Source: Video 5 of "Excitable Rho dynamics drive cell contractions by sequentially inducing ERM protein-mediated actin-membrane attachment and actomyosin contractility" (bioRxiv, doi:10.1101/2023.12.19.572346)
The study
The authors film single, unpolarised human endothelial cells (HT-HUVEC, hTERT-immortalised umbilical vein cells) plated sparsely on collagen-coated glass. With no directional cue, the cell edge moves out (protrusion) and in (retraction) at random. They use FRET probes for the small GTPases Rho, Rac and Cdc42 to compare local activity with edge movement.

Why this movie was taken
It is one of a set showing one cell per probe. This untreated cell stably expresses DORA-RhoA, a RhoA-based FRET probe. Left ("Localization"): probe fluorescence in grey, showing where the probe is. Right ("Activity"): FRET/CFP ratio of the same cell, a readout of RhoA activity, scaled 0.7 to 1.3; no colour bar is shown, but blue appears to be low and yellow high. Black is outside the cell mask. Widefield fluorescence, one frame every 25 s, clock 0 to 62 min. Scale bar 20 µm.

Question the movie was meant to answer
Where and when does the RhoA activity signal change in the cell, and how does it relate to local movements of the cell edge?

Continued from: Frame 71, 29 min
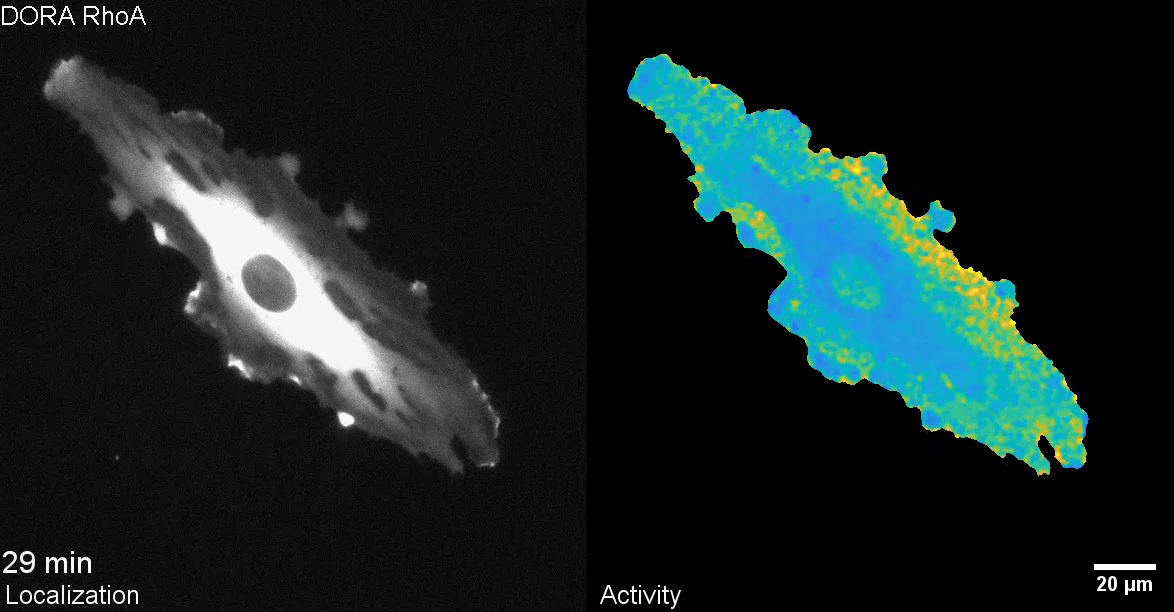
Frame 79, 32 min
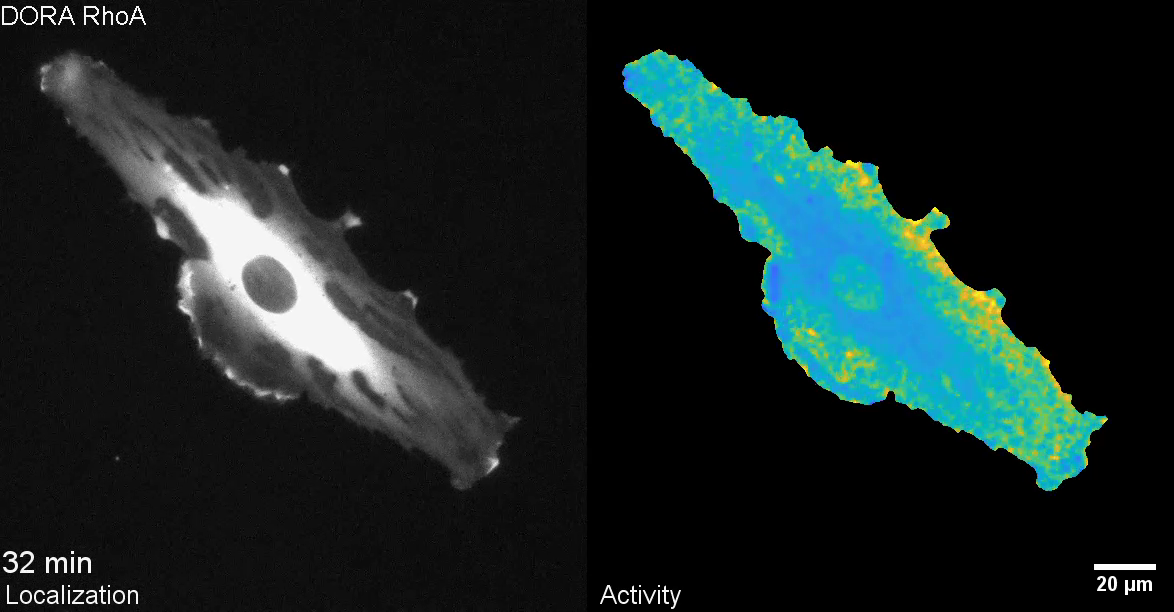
RhoA activity keeps pulling in the receding flank, now against adhesions that hold. The active band rose toward the broad end for about two minutes, then narrowed toward the margin as the cortex drew in by up to about 6 µm. The edge became concave arcs slung between low-activity knobs, the shape expected when actomyosin tension pulls on a few anchored points.

On the opposite flank, the lobes beside the nucleus fused into one broad front. A notch between them deepened briefly, then filled within about a minute, and the margin advanced roughly 5–7 µm behind a continuous probe-rich, mostly low-activity rim. Active patches grew several micrometres inland during this advance; earlier fronts suggest they may foreshadow retraction, but mDia-linked support is also possible. In the tapered half of this flank, a low-activity lobe was pulled in by about 7 µm and absorbed as the older active patch beside it faded, another retraction without a strong local signal.

The broad tip closed its slit and widened while patchy activity spread inside, again showing that RhoA activity can accompany protrusion.

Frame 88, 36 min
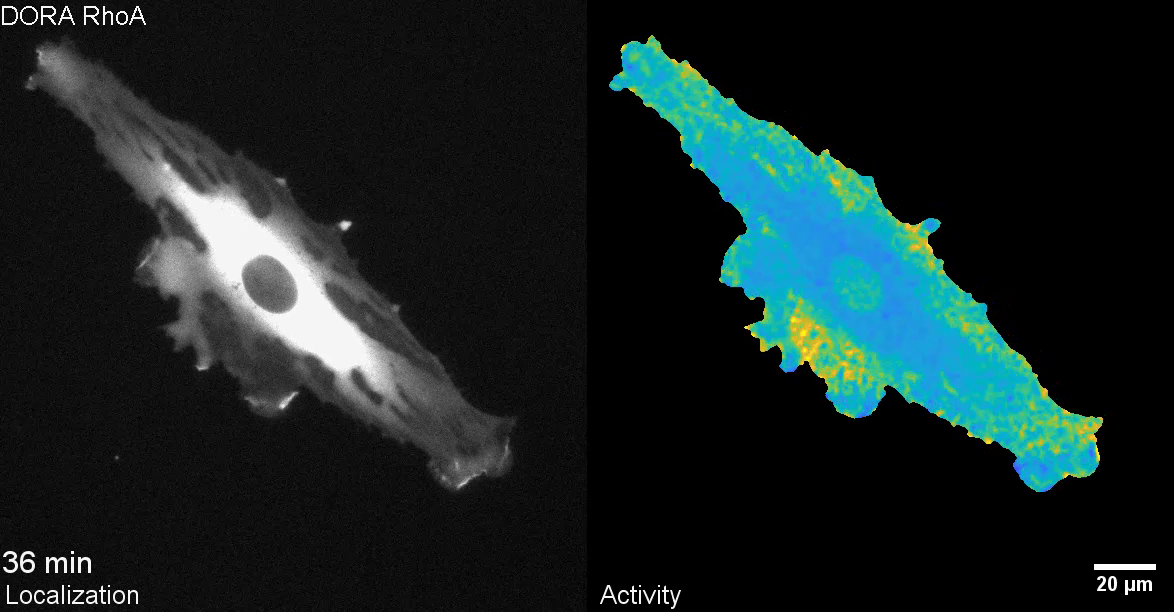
RhoA activity is switching flanks again. On the withdrawing flank, the cortex absorbed the knob toward the broad end, probably as its adhesions let go, and the concave arcs there straightened several micrometres inward. RhoA activity then faded along most of this margin, leaving a hotspot beneath the remaining stalked knob, where tension is probably still resisted.

On the opposite flank, the inland patches strengthened throughout the interval into a deep band. The continuous rim broke up and the edge is now mixed: clefts beside the band opened and cut back to about the starting margin or 2 µm behind it, while mostly low-activity knobs and lobes pushed several micrometres farther. The inland activity therefore foreshadowed front break-up, though not yet wholesale retraction. Next to the band, a rounded, probe-rich lobe grew roughly 10–15 µm, mostly within two minutes, with low activity. Rac-driven actin growth is likely, perhaps helped by cytoplasm squeezed from the contracting region.

The broad tip spread a low-activity ruffle beside a persistently active corner; the tapered tip forked and extended about 5 µm.

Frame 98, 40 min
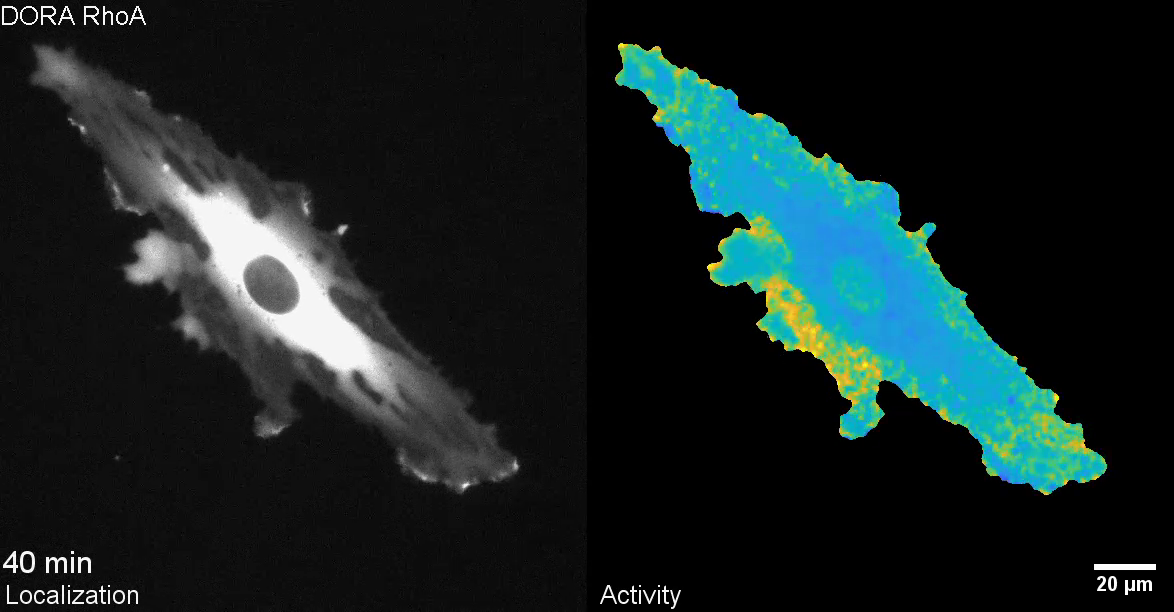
RhoA activity now drives the flank with the deep band into overt retraction. The band rose over about a minute, then persisted as the margin drew in roughly 5–7 µm and absorbed the knob between its two ends. The lobe toward the broad tip was remodelled into a stalked knob: active margins drew in at its base while its low-activity, probe-rich end pushed about 7 µm farther out, so contraction and protrusion worked within one lobe. The rounded lobe reached slightly farther but narrowed at its base, where active patches now flank it; contraction may be pinching it off from the cell body.

Protrusion shifted to neighbouring low-activity domains. Beyond the rounded lobe, a ruffle spread about 7–8 µm into the tapered half. On the opposite flank, RhoA faded around the stalked knob, and a ruffle then pushed out beside it, mostly in the last minute. The knob remains, so RhoA can switch off, and protrusion resume, before a tethered knob is absorbed.

At the broad tip, the formerly active corner withdrew as activity there waned, while the low-activity ruffle widened.

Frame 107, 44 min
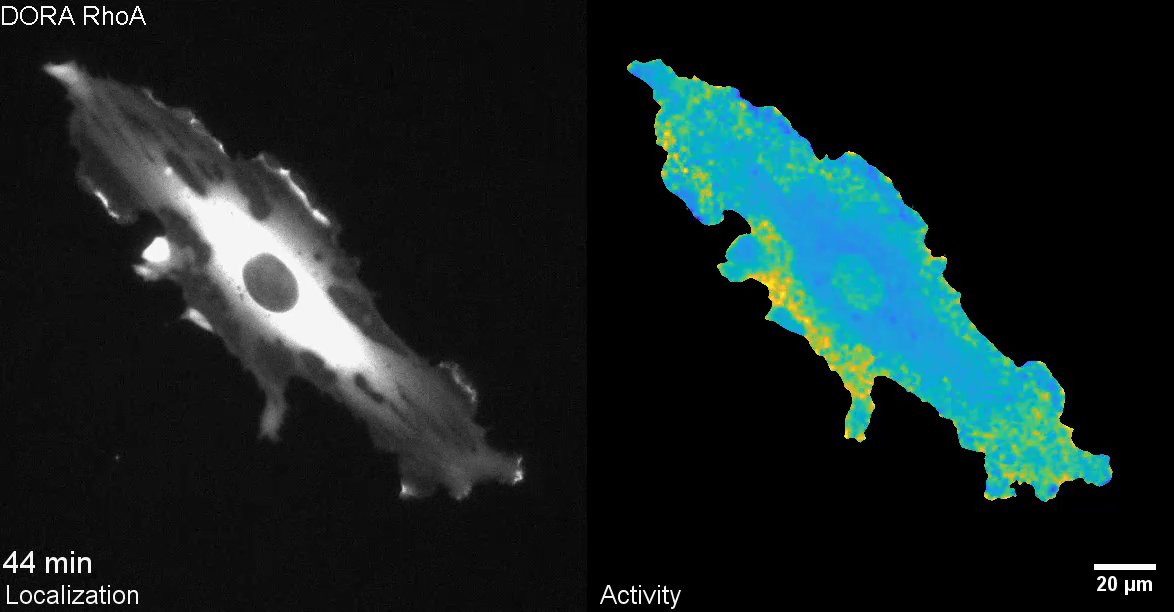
RhoA activity is squeezing the withdrawing flank's remaining lobes into remnants. The band persisted while narrowing, and the margin drew in by up to about 6 µm beside the nucleus but less elsewhere. The rounded lobe collapsed into a compact, very probe-rich but low-ratio knob beside its active neck, as expected if contraction at the base gathers its membrane and cytoplasm. The knob toward the broad tip thinned to a stalk, probably still anchored.

Opposite, the ruffle beside the nucleus advanced several micrometres behind a low-activity rim and overran the stalked knob, so a remnant can be reclaimed by protrusion as well as by absorption. Another low-activity front advanced in the tapered half; its one-frame high-ratio streak suggests motion between exposures.

In the tapered half of the withdrawing side, the ruffle spread up to about 8–10 µm, then active patches appeared inland within the last two minutes, possibly an early contractile switch. At the broad tip, activity rose slightly as the ruffle split into prongs and clefts, while a new ruffle emerged alongside. The tapered tip shortened by about 7 µm with low activity.

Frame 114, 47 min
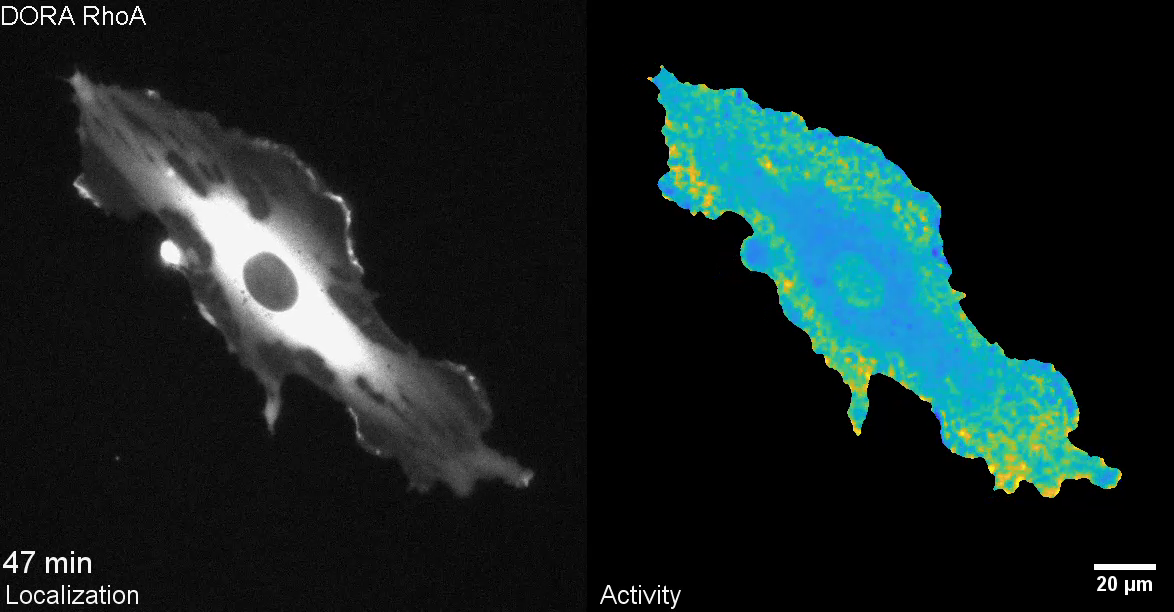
RhoA is shutting down along the withdrawing flank as its retraction finishes. The band declined only gradually for about two minutes while the cortex absorbed a lobe beside the nucleus and pulled the compact, low-ratio knob roughly 5 µm closer. The band then broke into weaker patches along a smoother margin. The knob toward the broad tip remains on a thinning stalk with activity at its base, so tension there is probably unresolved.

In the tapered half, inland patches persisted and the edge drew in about 3 µm on either side of a low-activity corner, which itself pushed outward by nearly as much behind a probe-rich rim; the activity foreshadowed a partial retraction. The tapered tip shortened steadily by 7–8 µm with low activity.

On the opposite flank, two fronts fused, filling their notch by about 7 µm. RhoA patches then appeared inland and spread into a diffuse band while the beaded rim stayed out, possibly priming contraction. Near the broad tip, low-activity ruffles advanced on both sides of a persistently active interior, so RhoA activity again accompanies protrusion there.

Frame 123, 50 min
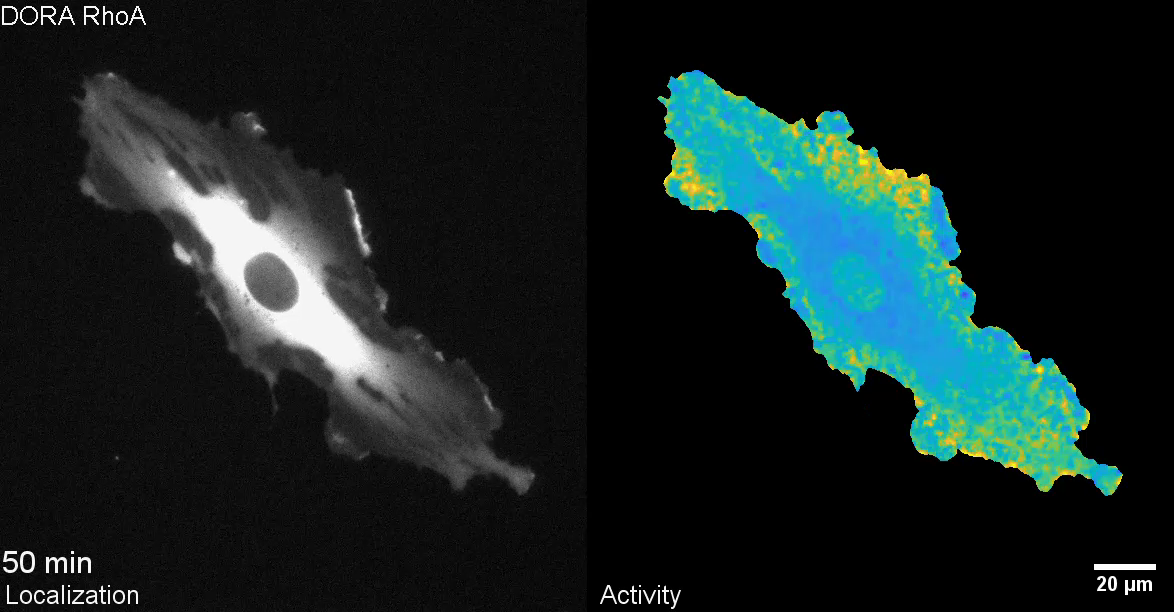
RhoA activity now pulls in part of the flank that was protruding. The diffuse band between the nucleus and the tapered end strengthened and reached the margin. The cortex there then became scalloped and drew in by about 3 µm, while one stretch of low-activity rim gathered into a knob and pushed about 7 µm outward. The inland patches therefore did foreshadow retraction, consistent with ROCK–myosin tension building up, but the knob shows that a low-activity spot can protrude from within the active stretch. Next to it, toward the broad end, probe-rich, low-activity ruffles advanced several micrometres, so only one domain of the flank has switched.

On the opposite flank, RhoA signal faded at the base of the stalked knob as the knob was pulled in by more than 10 µm, leaving a faint thread; its adhesion probably weakened, relieving the tension. The compact knob beside the nucleus also shrank into the cortex.

At the broad tip, the active scalloped edge withdrew several micrometres and its activity became patchier. A neighbouring lobe spread roughly 10 µm and contains mixed activity, probably Rac-driven growth in which RhoA is already being reactivated. The tapered tip shortened by another 5 µm.

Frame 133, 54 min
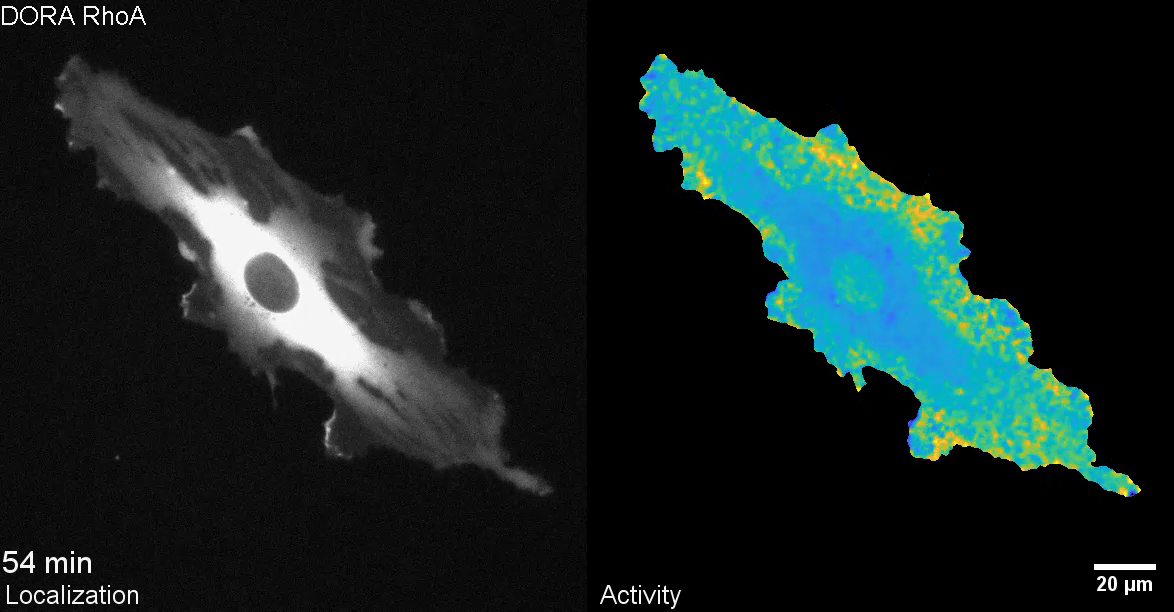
RhoA activity keeps the retracting domain between the nucleus and the tapered end moving in, while low-activity domains elsewhere protrude. The band there dipped briefly, then settled into two hotspots as the margin withdrew about 5–7 µm and the rounded knob narrowed to a point, probably pulled against an adhesion. Next to it, toward the broad end, the ruffle crept outward as its rim broke into clumps. Beyond that, a lobe spread roughly 7–9 µm but already carries patchy activity, perhaps contraction being primed or mDia at work.

On the opposite flank, a small bud beside the nucleus grew into a low-activity ruffle of about 8 µm. The tapered tip extended roughly 8 µm, first as forked fingers whose cleft then filled, consistent with Rac-driven actin growth. Beside it, the active corner withdrew several micrometres as its RhoA patch shrank.

At the broad tip, the active scalloped edge drew in further, yet the thin prong lengthened with mostly moderate activity. The neighbouring lobe now has an active base behind a low-activity, probe-rich rim, which may foreshadow its collapse.

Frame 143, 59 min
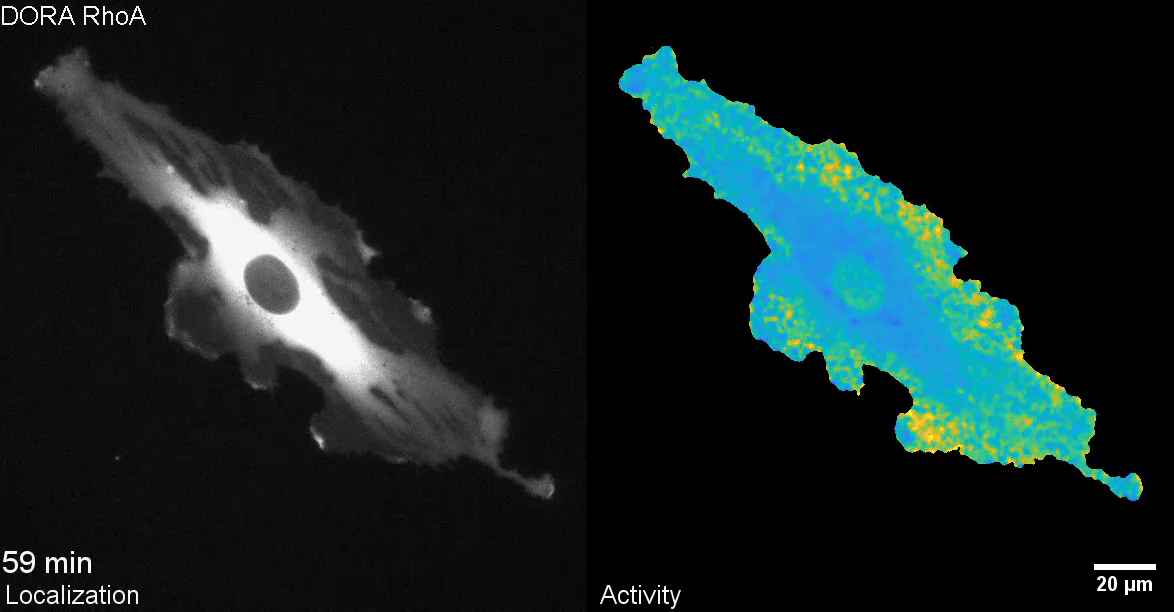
RhoA activity is now being primed inside fresh protrusions while older active margins contract. Beside the nucleus, the ruffle spread up to another 9 µm behind a probe-rich rim. RhoA patches appeared inland about midway through the interval and strengthened while it advanced, resembling the inland activity that earlier preceded retraction. Next to it, protrusion turned the thread's base into a blunt lobe.

On the opposite flank, both hotspots persisted as the margin drew in about 5–6 µm. The cortex absorbed one bump, while another point stayed out, probably adhesion-held. Nearer the broad end, RhoA activity in the recently spread lobe rose for about a minute and then fell back. Its side toward the broad tip withdrew 3–4 µm and its bright rim condensed into a knob, while its other side still filled outward, so it has only begun to contract.

The tapered tip extended roughly 6–7 µm with low activity, while its neighbouring corner was pulled in as its patch faded. The broad tip's lobe has not collapsed: it widened slightly despite a stronger active base. The prong's stalk thinned and its end rounded with low activity.

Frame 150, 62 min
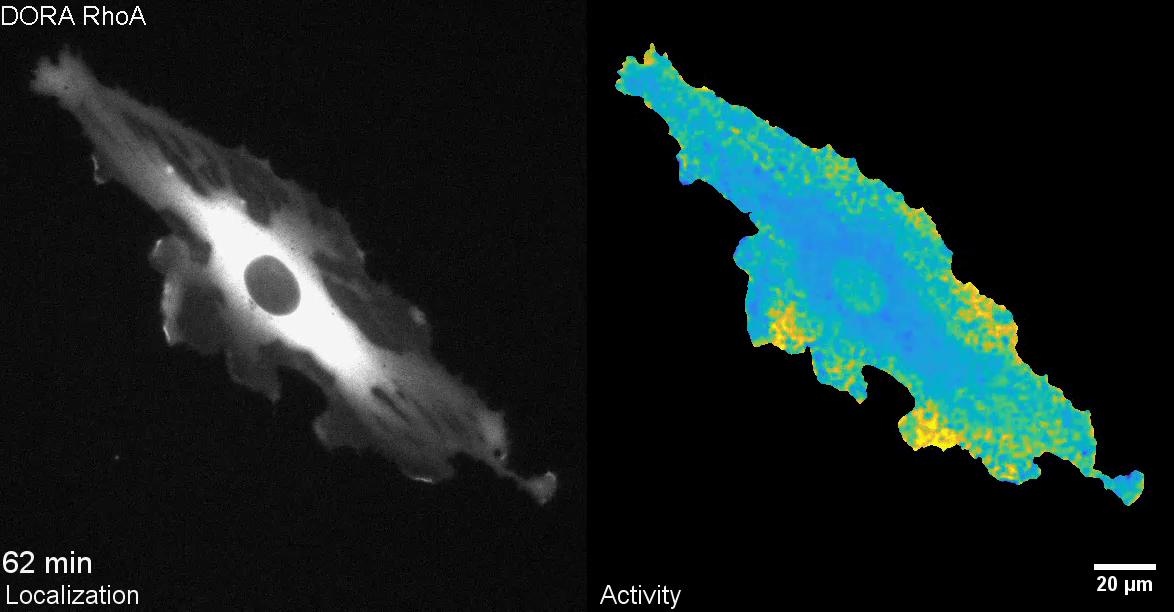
RhoA is shutting off along the retracting flank between the nucleus and the tapered end as that retraction finishes, while RhoA activity concentrates in three lobes. There, both hotspots weakened as the remaining adhesion-held point was absorbed and the margin smoothed. Nearer the broad end, the contracting lobe's patches merged into a strong band reaching the edge. It drew in only slightly and its condensed knob dimmed, so tension may still be building.

On the opposite flank, scattered activity in the ruffle beside the nucleus condensed into one inland patch. The outer rim stayed out with low activity, and within about two minutes a new low-activity bud grew roughly 9 µm toward the tapered half, so the priming has not yet produced retraction. A low-activity ruffle also emerged near the tapered tip.

The broad tip's lobe still resists its stronger active base. Beside it, the margin pushed out about 5 µm with patchy activity. Across the hour, RhoA most often accompanied retraction, often building up inland beforehand, but this tip shows that local context matters, perhaps through adhesion or mDia.

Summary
RhoA switches on and off within minutes in local edge domains, several micrometres deep. Active RhoA probably drives ROCK–myosin contraction; once it fades, the margin often protrudes, probably through Rac-driven actin growth. Neither myosin nor Rac was imaged in this cell, but in a sister movie of a cell carrying a Rac probe the ratio rises with protrusion.

The active band at 0 min faded by 2 min, and activity moved to the opposite flank, which withdrew until about 10 min while the first flank mostly spread. By 12 min inland activity had tipped the first flank into retraction, and the quiet flank protruded from about 12–14 min. Activity travelled toward the broad tip (17–21 min). Between 24 and 29 min the roles exchanged: the opposite flank retracted and the first protruded. They exchanged again from 36 to 40 min and, less cleanly, around 50–54 min. By 62 min activity was concentrated in a few lobes, not all retracting. Many withdrawing margins carried low-activity knobs, probably held by adhesions, and some of these first pushed outward (29, 40, 50 min). The cell stayed elongated throughout, and its spread area grew by about 14%.

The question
RhoA activity rises mostly in peripheral bands and patches, often several micrometres behind the edge, while the probe-rich perinuclear cytoplasm stays low; part of this edge-to-centre gradient is geometric, so the local changes over time are the better evidence. Activity most often accompanies retraction, as at 2–9, 12–17, 29 and 40 min, and along both flanks it is higher where the edge withdraws than where it is still or advancing. Inland patches appeared minutes before withdrawal at 9–12, 24–29 and 47–50 min. Fresh protrusions usually had low-activity rims (14, 24, 44 min), although patches often appeared behind them while they still advanced. Exceptions include the broad tip extending with active patches (24–32 min) and the tapered tip shortening with low activity (4, 44–47 min).

The movie answers this partly: location and association are clear. Activity fits edge velocity best when taken about 1–2 min earlier, but the peak is broad and a RhoB-probe cell measured the same way gives a slight opposite order, so the lag is not settled; causation is untested. In fibrosarcoma cells, high RhoA-GTP also precedes retraction (PMC8942371).

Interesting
1. The flanks alternated (around 11, 27, 39 and 53 min): whenever one moved in on average, the other moved out (correlation of mean edge velocities about −0.9), while the nucleus hardly moved. Membrane tension, cytoplasmic flow or shared regulators could couple them, but two slow, independent rhythms could also fall out of step by chance over only about two cycles. Confidence: high for the pattern in this cell, low for coupling. Test: cross-correlate opposite edges in many cells, then activate RhoA optogenetically on one flank and watch the other.

2. RhoA activity shifted along a flank while its older end switched off (9, 17–21 min), and protruding fronts travelled the same way. This could be an excitable wave with delayed inhibition, as in the GEF-H1-amplified Rho contraction network of other adherent cells (PMC7710677), or tension passed to neighbouring adhesions. Confidence: moderate to high for the movement, low for the mechanism. Test: edge kymographs, with GEF or GAP depletion and myosin inhibition.

3. The broad tip often resisted or extended despite activity (24–32, 59–62 min), whereas knobs often had low activity beside active bases. Strong adhesion or mDia might separate signalling from retraction; in other migrating cells RhoA–DIA signalling is thought to dominate at the front and RhoA–ROCK at the rear (PMC7380942). Confidence: moderate for the pattern, low for the cause. Test: image paxillin and myosin with the probe, and compare mDia depletion with ROCK inhibition.

